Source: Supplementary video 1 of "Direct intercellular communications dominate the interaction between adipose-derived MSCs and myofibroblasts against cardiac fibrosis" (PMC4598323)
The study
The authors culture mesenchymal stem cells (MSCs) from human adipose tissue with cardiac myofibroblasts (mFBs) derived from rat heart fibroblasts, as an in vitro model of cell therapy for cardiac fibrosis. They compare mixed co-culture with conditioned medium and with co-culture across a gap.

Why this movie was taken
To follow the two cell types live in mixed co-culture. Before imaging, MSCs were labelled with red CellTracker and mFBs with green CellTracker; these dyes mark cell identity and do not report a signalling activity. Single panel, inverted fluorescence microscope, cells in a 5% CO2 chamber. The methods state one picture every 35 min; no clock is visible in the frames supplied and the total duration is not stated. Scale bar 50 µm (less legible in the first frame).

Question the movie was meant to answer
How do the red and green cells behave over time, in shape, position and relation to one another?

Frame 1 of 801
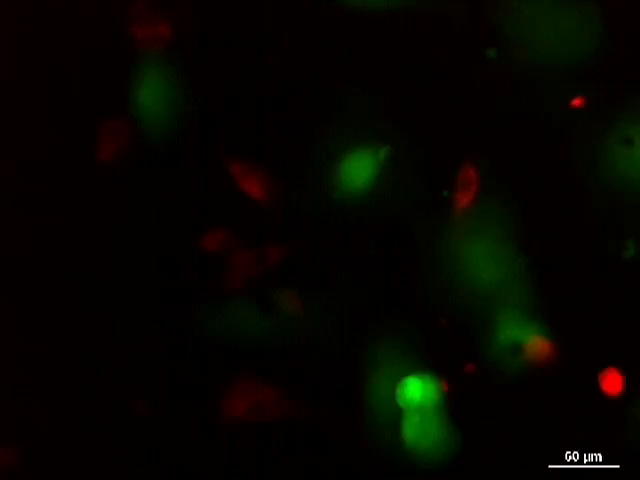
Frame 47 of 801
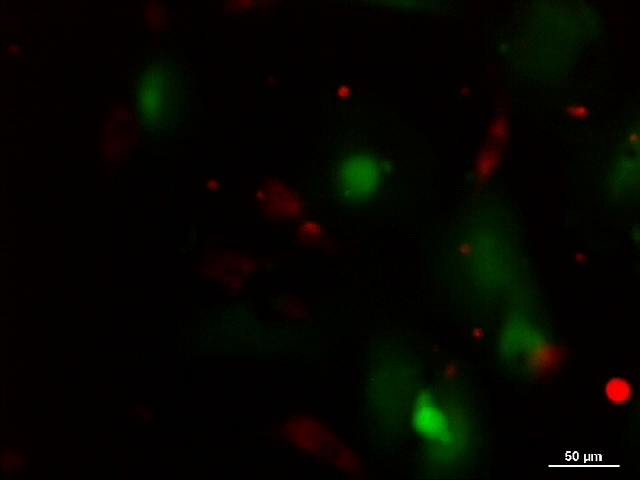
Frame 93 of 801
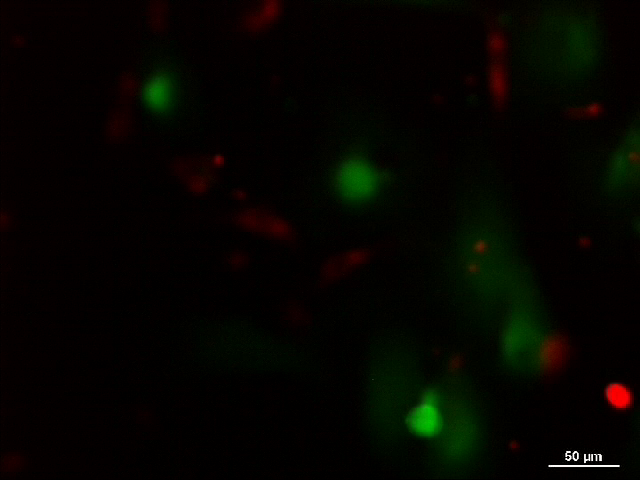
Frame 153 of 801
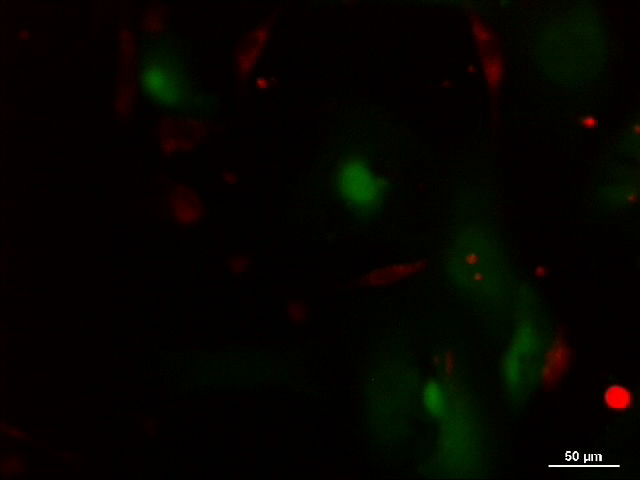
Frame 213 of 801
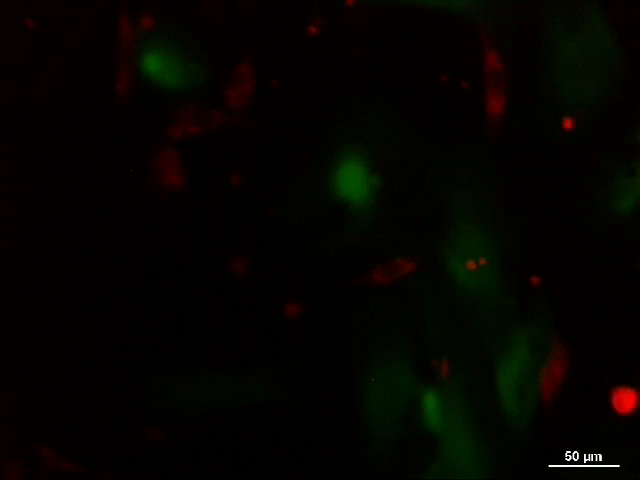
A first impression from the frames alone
An MSC stays nested in one mFB for the whole movie, then its dye breaks into granules. Seen: one MSC-labelled body stays with one mFB throughout. It is smooth through about frame 572, then coarse by 595 and clearly granular from 609 to 801. Once the roughly 16 µm offset between the dye images is allowed for, it fits a gap in the mFB's own dye, and the dyes never blend. Other MSCs change partners within hours, so this pair is exceptional. Inference: an engulfed or invading cell (cell-in-cell, entosis or efferocytosis) that stays intact for about 17 h and is then broken down. An MSC lodged on or under the mFB that dies in place remains possible.

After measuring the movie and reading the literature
A stem cell perhaps swallowed by a myofibroblast
In one of one such pair, a red-labelled stem-cell body stays within the outline of a single heart myofibroblast and turns granular after about 16.5 hours, which would fit a swallowed cell being broken down, but a dye gap that would suggest it is inside is seen at only 27 of 41 time points and no depth images exist.

The test that would settle this, a z-stack with membrane and lysosome labels, cannot be run on these files, and the substitute I could run gives a mixed answer. So I report a behaviour and a possible cause, in one pair.

Human MSCs (red) and rat cardiac myofibroblasts (mFBs, green) were filmed for about 23 h. One red body at the lower right stays with one mFB. In the raw movie the two look side by side because the green image is displaced by 22.6 px; I measured this against phase contrast in the companion movie, which is the same recording. After correction the red body lies inside the mFB's phase outline at 15 of 15 time points drawn, k8 to k39. No separate MSC edge or halo is seen there. Before k7 there is no phase image.

If the body were inside, the mFB's dye should be thinner over it. It is, at 27 of 41 exposures: 14 of 14 at k7-20 and 4 of 4 at k25-28, but 1 of 7 at k0-6, 0 of 4 at k21-24 and 8 of 12 at k29-40. Compared with the same mask placed elsewhere on green, it is in the lowest tenth at 12 of 41. A blind search for the hole placed 3 of 33 hits where predicted. The first reader's gap is therefore real for part of the movie, not all of it.

The break-up is clearer. Between 981 and 1016 min the mean red falls from 48 to 31 and the area grows by a third; from the next exposure granularity rises from 0.07-0.10 to 0.14-0.20, with no field-wide change in sharpness. Two cautions: other MSCs are as granular, and a red patch with counts close to those lost appears at the mFB border in the same interval.

I put internalisation at about 55%, most simply uptake of a dying MSC; live invasion is possible. An MSC flattened on or under the mFB, at about 35%, fits the 14 exposures without a gap. Entry, membrane, death and lysosomal breakdown are untested.

The paper does not report this in the parts read, and Fig. 4A crops the pair out; the supplement shows other assays. Fibroblast uptake of dead cells is known, as is engulfment by cardiac myofibroblasts, which I know only through later papers. What would be new is the MSC as cargo.

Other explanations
1. MSC flattened on or under the mFB, dying or re-spreading there, about 0.35. For: no gap at 14 of 41 exposures, including 4 of 4 at k21-24 and 6 of 7 at k0-6; area grows as red dims; border patch at k29 with near-matching counts; widefield, one plane. A body pressing on the mFB could also thin the green. Against: no MSC edge seen in phase.
2. Entosis of a live MSC: included within the 0.55, about 0.4 of it. For: long compact period. Against: no entry, no sign of life seen; entosis in normal fibroblasts is not the usual setting (PMC7864402 says epithelial only), though MSCs can host ES cells.
3. Fusion, below 0.03: dyes stay separate.
4. Dye transfer or ordinary dye ageing, about 0.07. Ageing could explain the late granules, since other MSCs score as granular; it does not explain a compact red body at the start.
5. Focus: early blur to k7 is partly focus and may hide a gap at k0-6; the k28-29 change is not field-wide.
6. Border patch as unrelated MSC process: unresolved.

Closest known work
Nearest opened: PMC7864402 (opened): normal fibroblasts take up heat-killed cells, about 1% in 4 h for one line. Same: fibroblast as non-professional phagocyte. Different: homotypic, killed cargo, hours.
PMC7373612 (opened) and PMC9102016 (opened) restate Nakaya et al. 2017 J Clin Invest (not opened): cardiac myofibroblasts engulf dead cells after infarction; the review calls it 'some experimental evidence'. Same: engulfing cell type. Different: infarct dead cells, not MSCs.
PMC5101832 (opened): ES cells inside MSCs by entosis, released or degraded. Different: MSC is the host.
PMC9688732 (not opened; abstract opening): transplanted MSCs undergo apoptosis and clearance.
Left as new, if real: an MSC as the cargo of a cardiac myofibroblast, followed for about 23 h. Six of the eight searches were on this; none showed such a pair.

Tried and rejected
Whole-field green-phase cross-correlation: unstable peaks, replaced by blob matching, where the second ('cen') cell gave erratic values early. Inside/ring ratio: >=1 in 14 of 41 and confounded by the mFB's gradient. Blind dark-spot search: 3 of 33 near prediction. Plane-corrected contrast with moved-mask null: 27 of 41 negative, 12 of 41 in the lowest tenth. Granularity against other MSCs: not distinctive. Co-movement (median separation 12 µm, maximum 24 µm) not used, since the green threshold follows the brightest part. Withdrawn from my earlier draft: that the body was shown nested from the first exposure.

